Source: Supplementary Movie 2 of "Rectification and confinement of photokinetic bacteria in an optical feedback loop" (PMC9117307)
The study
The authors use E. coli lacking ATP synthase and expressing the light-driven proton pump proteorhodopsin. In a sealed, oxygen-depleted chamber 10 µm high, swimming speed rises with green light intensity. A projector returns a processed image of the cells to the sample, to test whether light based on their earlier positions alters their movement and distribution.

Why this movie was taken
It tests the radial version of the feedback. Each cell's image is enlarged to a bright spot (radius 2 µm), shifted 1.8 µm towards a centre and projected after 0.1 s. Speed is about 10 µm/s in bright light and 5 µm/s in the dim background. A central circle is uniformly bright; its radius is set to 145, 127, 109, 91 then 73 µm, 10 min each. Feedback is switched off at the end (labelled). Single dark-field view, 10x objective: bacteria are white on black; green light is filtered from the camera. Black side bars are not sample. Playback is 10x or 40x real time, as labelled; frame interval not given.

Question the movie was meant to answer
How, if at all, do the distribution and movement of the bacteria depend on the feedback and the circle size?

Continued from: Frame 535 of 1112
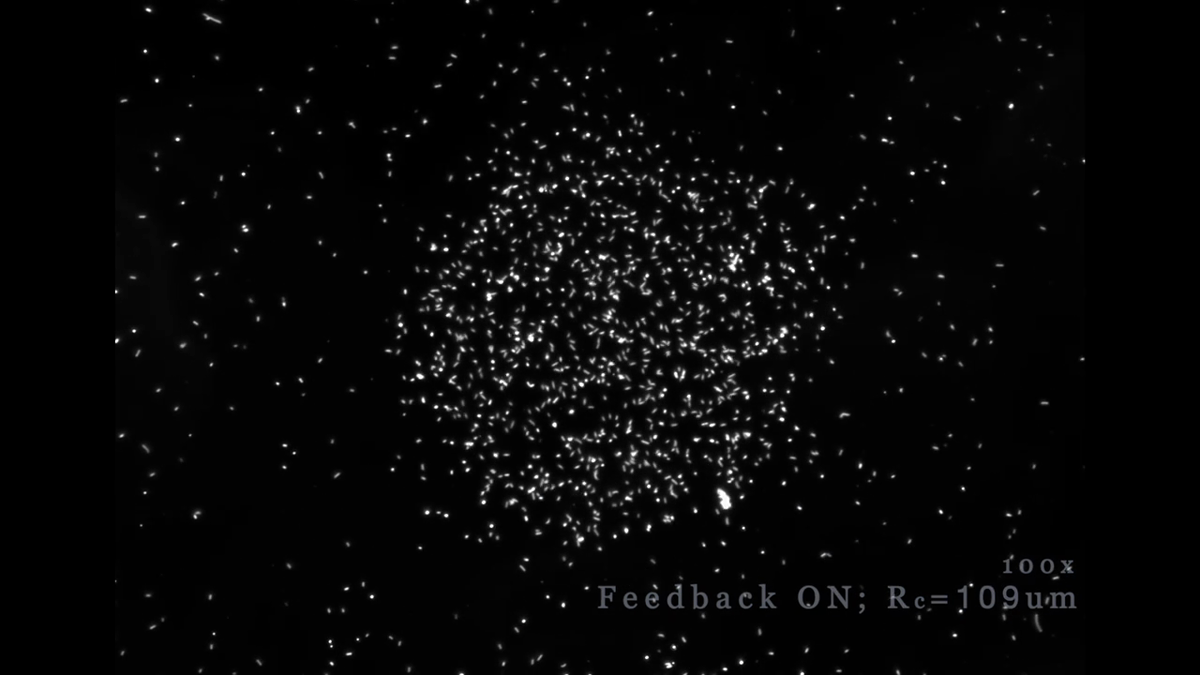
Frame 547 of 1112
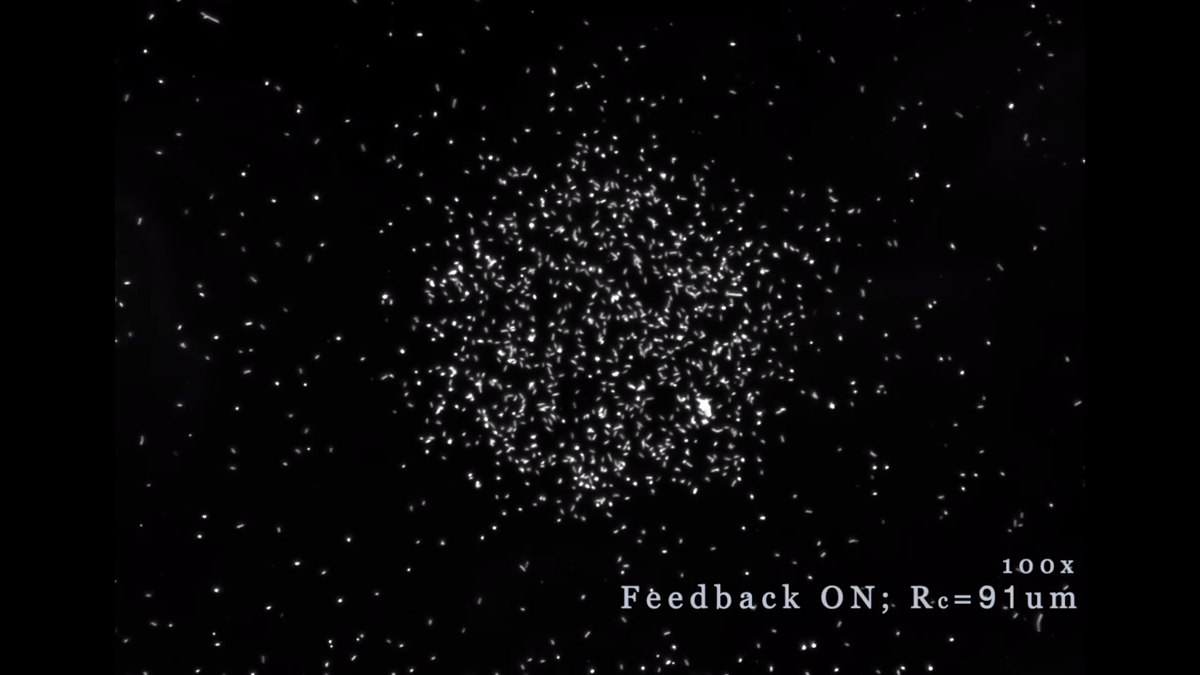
The population is making its third contraction, as bacteria left outside the new 91 µm circle are carried inward by the speed bias. The rim comes in by roughly 10–15 µm on every side within about eight frames of the 91 µm label first appearing, some 27 s, so it again moves at about 0.5 µm/s. The step is nearly complete, but a loose fringe persists outside the right side. Deeper cells still point every way and form only passing patches, so newcomers probably just pack the uniformly lit circle.

The aggregate first wanders out to about 180 µm from the centre, well beyond even the old edge, then turns inward and ends well inside the disc, at about 80 µm. It covers nearly 100 µm inward in about 27 s. This is further support for feedback acting on clusters, although its last leg, inside the uniform light, is probably just a chance run.

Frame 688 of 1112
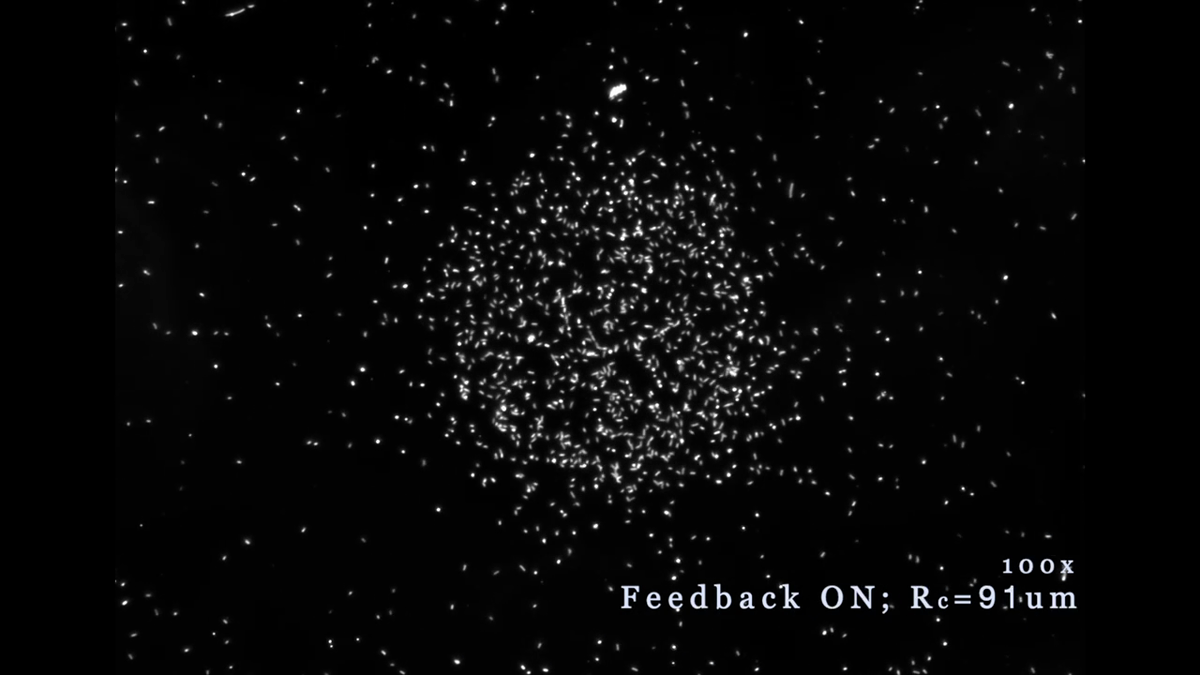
The bacteria complete the contraction for the 91 µm circle and then hold a fourth steady state for roughly eight minutes. The loose fringe mostly comes in early, after which the rim fluctuates around 122 µm without further net contraction. Cells inside rearrange completely and keep every heading, and their gaps and crowded patches never build a lasting central peak, so the circle still sets an area rather than a focus. The fringe shifts from moment to moment, but on average it is again slightly denser on the upper and right sides, which keeps a small light misalignment possible.

The aggregate makes the longest excursion so far. About a third of the way through it swims straight out to the field's upper border, about 240 µm from the centre and more than twice the circle's radius, turns there, and is back at the disc within about half a minute. It later crosses the rim several more times, once reaching about 200 µm. Repeated return despite such long excursions suggests confinement of clusters, though a much looser one than for single cells, perhaps because a body this large outspans the 1.8 µm shift.

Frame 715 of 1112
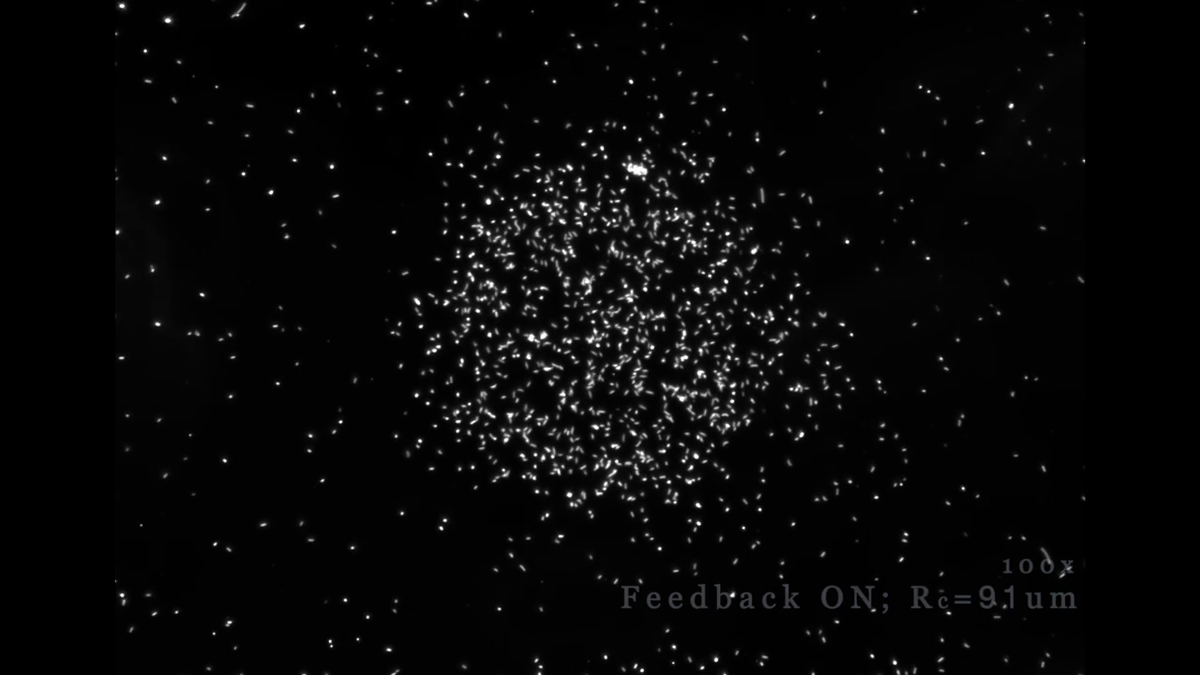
The population holds its steady state at the 91 µm setting as the label fades, and no contraction has begun. Cells inside exchange places completely and keep every heading, and their crowded patches form and dissolve without a lasting central peak. The fringe is thickest on the right flank by the end, so leakage shifts from moment to moment on top of any slight fixed asymmetry. Cells between 91 and 73 µm should be exposed to the bias next.

The aggregate first strays to about 210 µm from the centre, stays outside the upper rim for about a minute, then covers roughly 50 µm in about 17 s to end just inside the rim, looser in form. Another return supports loose confinement, though it cannot rule out chance.

A filament just outside the upper-right rim keeps changing orientation but stays within about 10 µm for the last minute. It is probably tethered or swimming poorly; if so, speed bias has little motion to act on.

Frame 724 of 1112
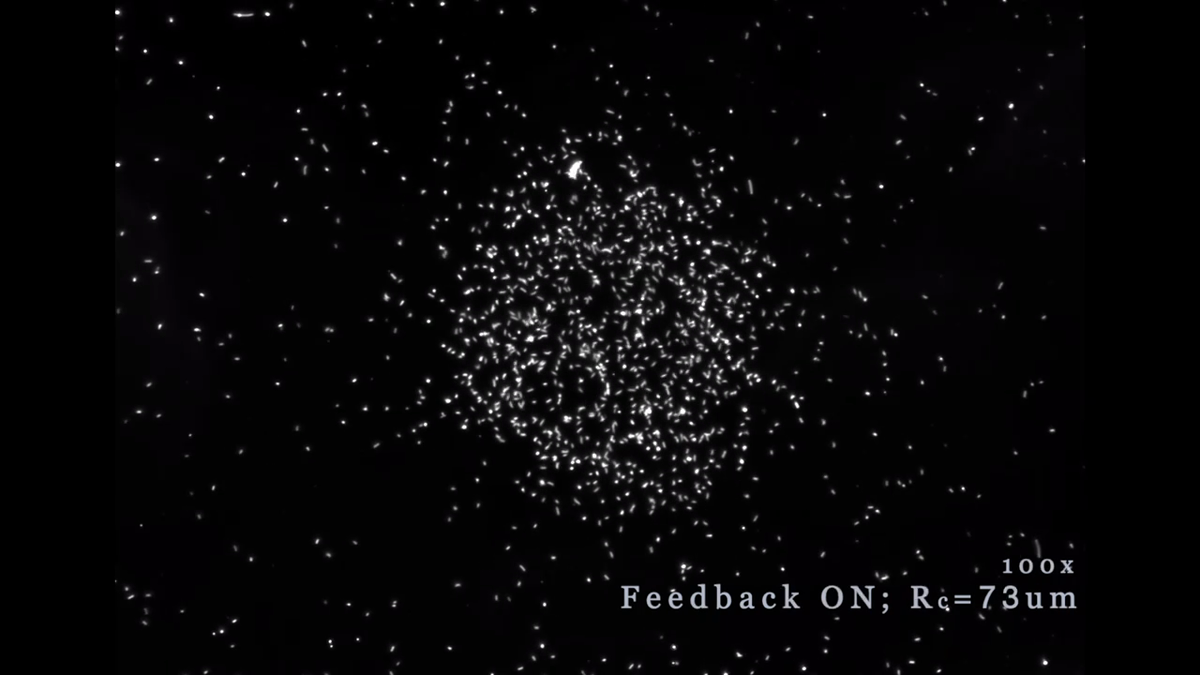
The population begins its fourth contraction as the uniformly lit circle shrinks to 73 µm, exposing another 18 µm ring to heading-dependent speed. Cells in the ring are carried inward: the right, left and lower sides each draw in by roughly 12–16 µm in about 25–30 s, again about 0.5 µm/s. The upper side has moved only about half as far, so the step is incomplete there. The lagging side differs from step to step (it was the lower side in the first two contractions), so chance differences in reorientation are the likelier cause of the lag. Headings inside stay mixed and there is no lasting central peak.

The aggregate becomes compact and moves about 10 µm inward, then slides along the rim and slightly out, ending beyond the new circle, as expected of loose confinement at best. The filament by the upper-right rim keeps turning in place while the disc withdraws from it, supporting tethering or poor motility.

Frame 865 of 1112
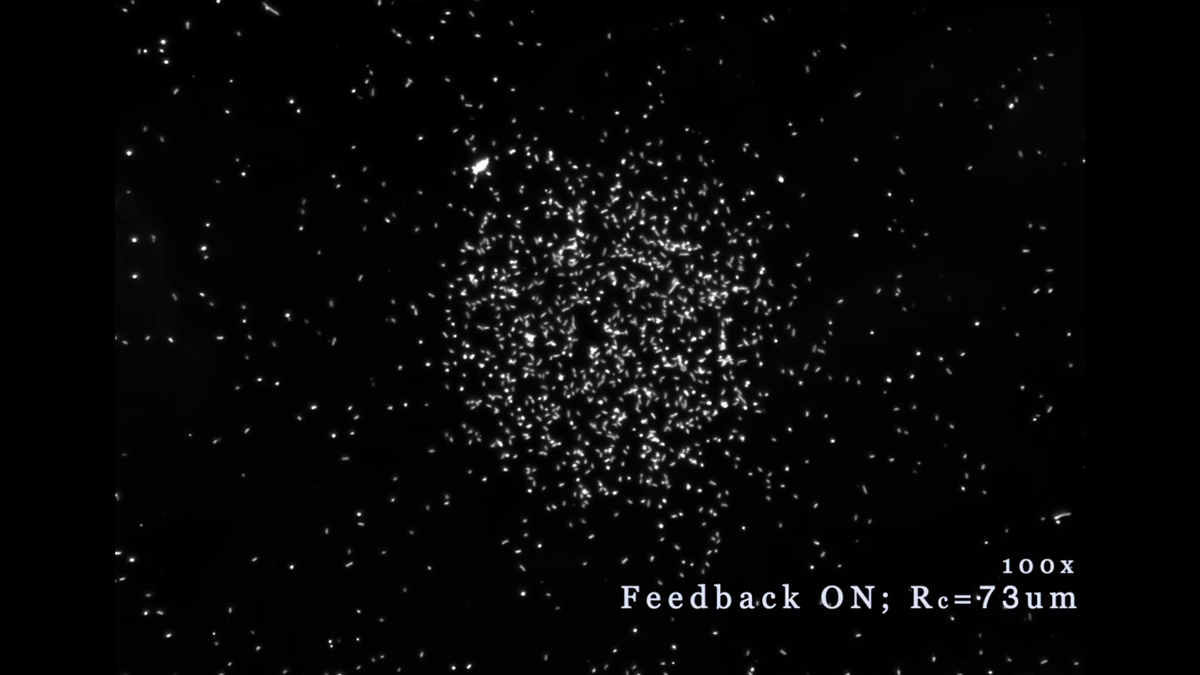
The population holds a fifth steady state for roughly eight minutes, but the disc withdraws little further: its rim stays near 109 µm, about 36 µm outside the 73 µm circle. This overhang has grown at each step, from about 22 µm at the 145 µm setting, and the edge has become softer. Fringes form and are drawn in again at changing places, lately on the upper and upper-left sides. Cells inside rearrange, keep every heading and build no lasting central peak. One possible reason for the soft, overhanging rim is crowding: neighbours' bright spots may overlap, lighting outward-heading cells too and weakening the bias.

The aggregate strays up to about 190 µm from the centre, passes near the centre, reaches the left rim, crosses back and ends beyond the upper-left rim. One crossing covers well over 100 µm in about 80 s, so confinement remains loose.

The filament by the upper-right rim moves tens of micrometres inward over the first two and a half minutes, if it is the same one, so my tethering suggestion was wrong; slow swimming or pushing by neighbours is likelier. A far-out stuck cell stays put.

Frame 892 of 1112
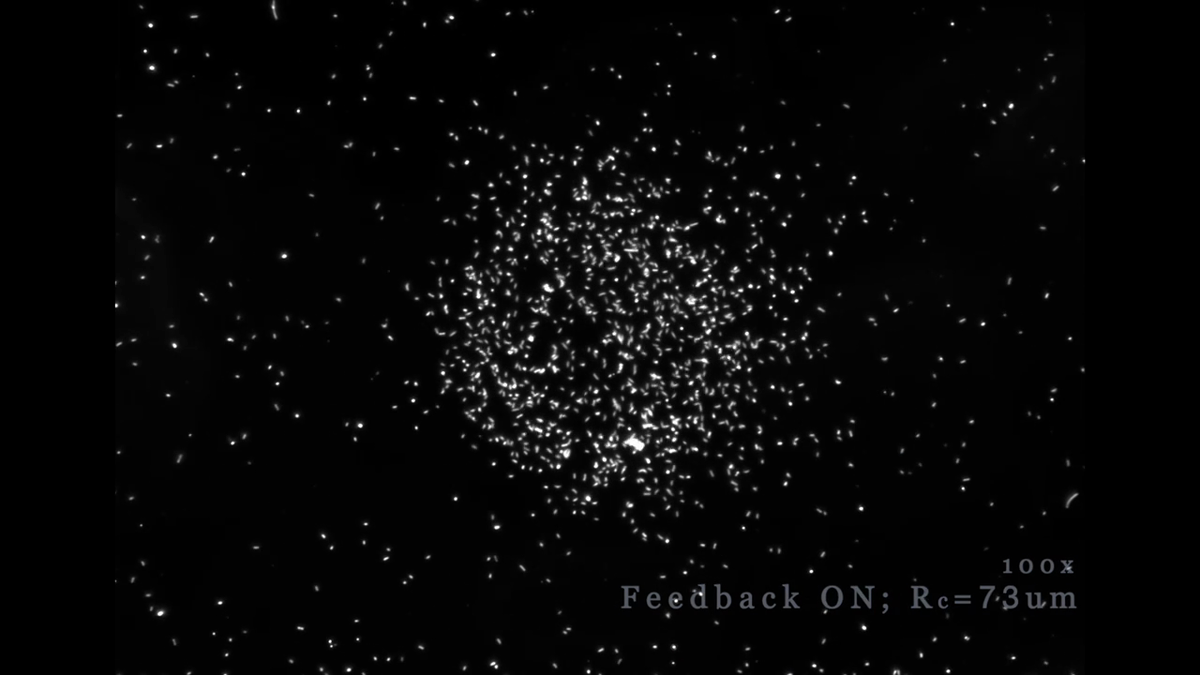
The population holds its 73 µm steady state to the end of the setting, and no dispersal is evident as the label fades. Over about a minute and a half, cells inside rearrange completely and keep every heading. A sizeable gap opens off-centre and closes within seconds, so nothing concentrates them at a focus. The fringe below persists at the lower right while another spreads along the right flank as the left edge stays fairly sharp; this one-sided loosening looks like ordinary leakage.

The aggregate swims in from beyond the upper-left rim to near the centre in about 30 s, then zigzags to the lower part of the disc without leaving. Its inward entry adds support for loose confinement by feedback, whereas the turns inside fit random wandering.

The filament far to the right again turns almost in place, consistent with tethering or poor motility. If feedback maintains the disc, switching it off should let the rim blur outward first.

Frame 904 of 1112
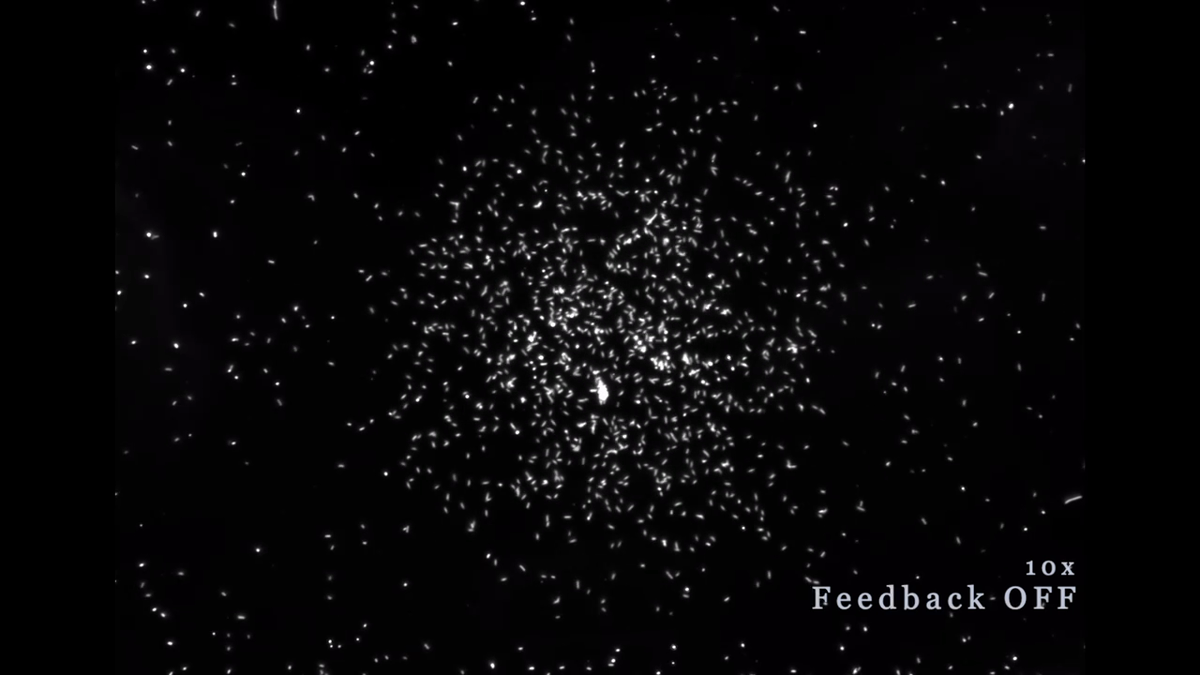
The disc is coming apart because, without feedback, a cell's speed no longer depends on its heading and outward swimmers simply leave. At the first "Feedback OFF" frame the rim is still fairly tight. Eight frames later it has loosened on all sides, with density falling gradually from a still-crowded middle, so the rim blurs first, as predicted. This shows that feedback was actively maintaining the disc.

With playback now labelled 10x, each frame should be about 0.34 s on average. The edge has therefore spread some 20–30 µm in under 3 s, close to the 10 µm/s of a single cell. Contraction was slower, about 0.5–0.7 µm/s at the rim, because it relied on a small bias between opposing runs; dispersal begins with straight runs. The continued swimming implies proteorhodopsin is still lit, probably uniformly.

The aggregate turns but moves only about 10 µm after switch-off, too little to test its confinement. The crowded middle is probably a remnant not yet emptied, rather than new gathering.

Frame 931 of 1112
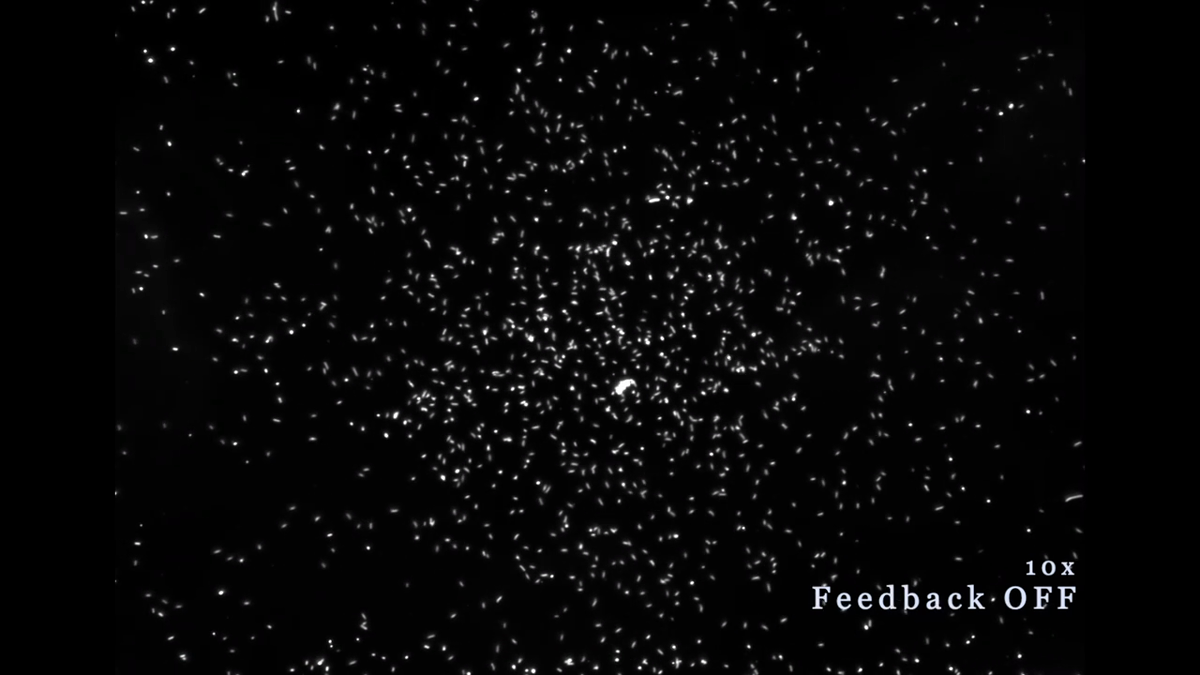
The released population keeps spreading as outward swimmers leave unopposed, and the crowded middle is now emptying. This confirms that the middle was a remnant, not new gathering. Over about 9 s the disc loses its remaining edge: its leading cells advance by roughly 80–100 µm and reach the field's upper border, while the centre thins steadily to a loose excess.

The leading cells move at close to one cell's speed, but they are only the straightest swimmers. If playback is 10x, swimming cells typically cover about 7 µm in half a second and nearly twice that in one second, but only about half as far again by two seconds. Many therefore turn within a second or two, much like the roughly 1 s runs of tumbling E. coli in other work (PMC3329434). Turning this often would let most cells spread more like diffusion than in straight lines.

The aggregate bends and rotates but shifts only about 10 µm, while single cells stream away. Its cells probably push against one another, so its confinement is still untested.

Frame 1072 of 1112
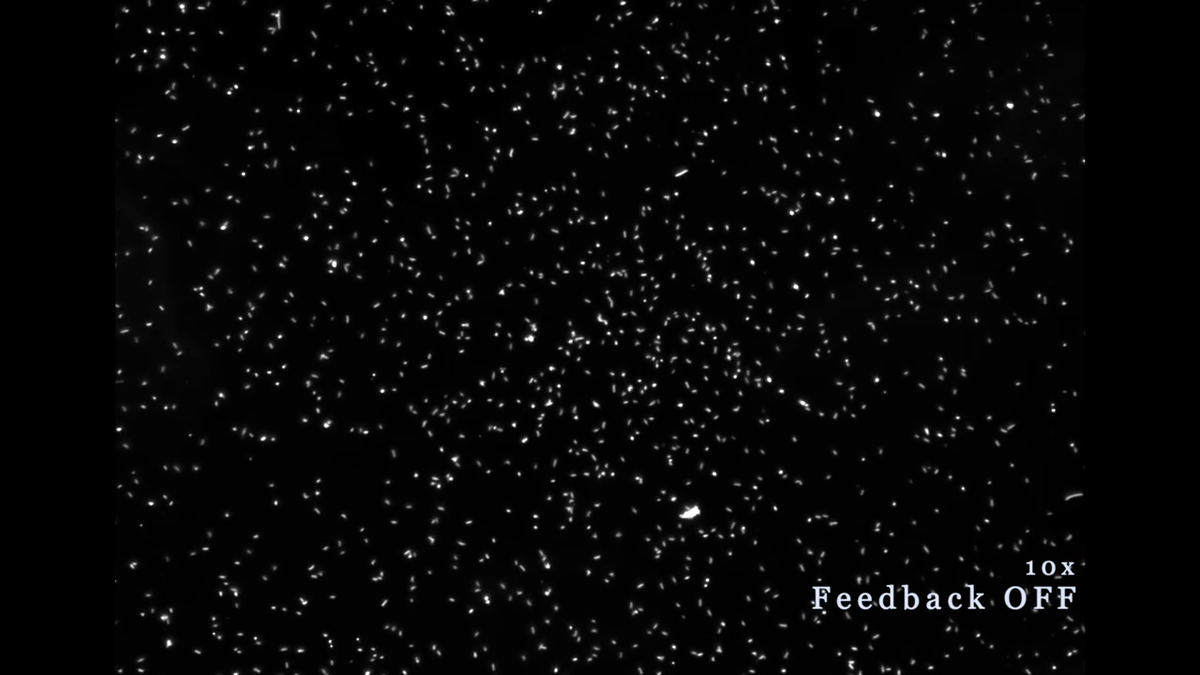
The bacteria are well on their way back to an unbiased population, because without feedback their runs carry no net inward drift and simply mix the cells across the chamber. Over about 48 s the central excess flattens into a ragged surplus while the surround fills in. Most of this happens in the first half, and no rim or focus re-forms. Much of the minutes-long gathering is therefore undone in about a minute, but not all: the middle is still about twice as crowded as the outskirts, unlike the even starting state.

The lingering surplus fits frequent turning. At up to 10 µm/s, cells that never turned could have gone several hundred micrometres and emptied the middle, so many probably reoriented on the way, spreading more like diffusion; slow swimmers may contribute too.

The aggregate now travels about 100 µm outward, then veers sideways, ending beyond the old 73 µm circle. It strayed that far under feedback too, so its confinement remains unsettled. A stuck cell left of centre stays put while its neighbours disperse.

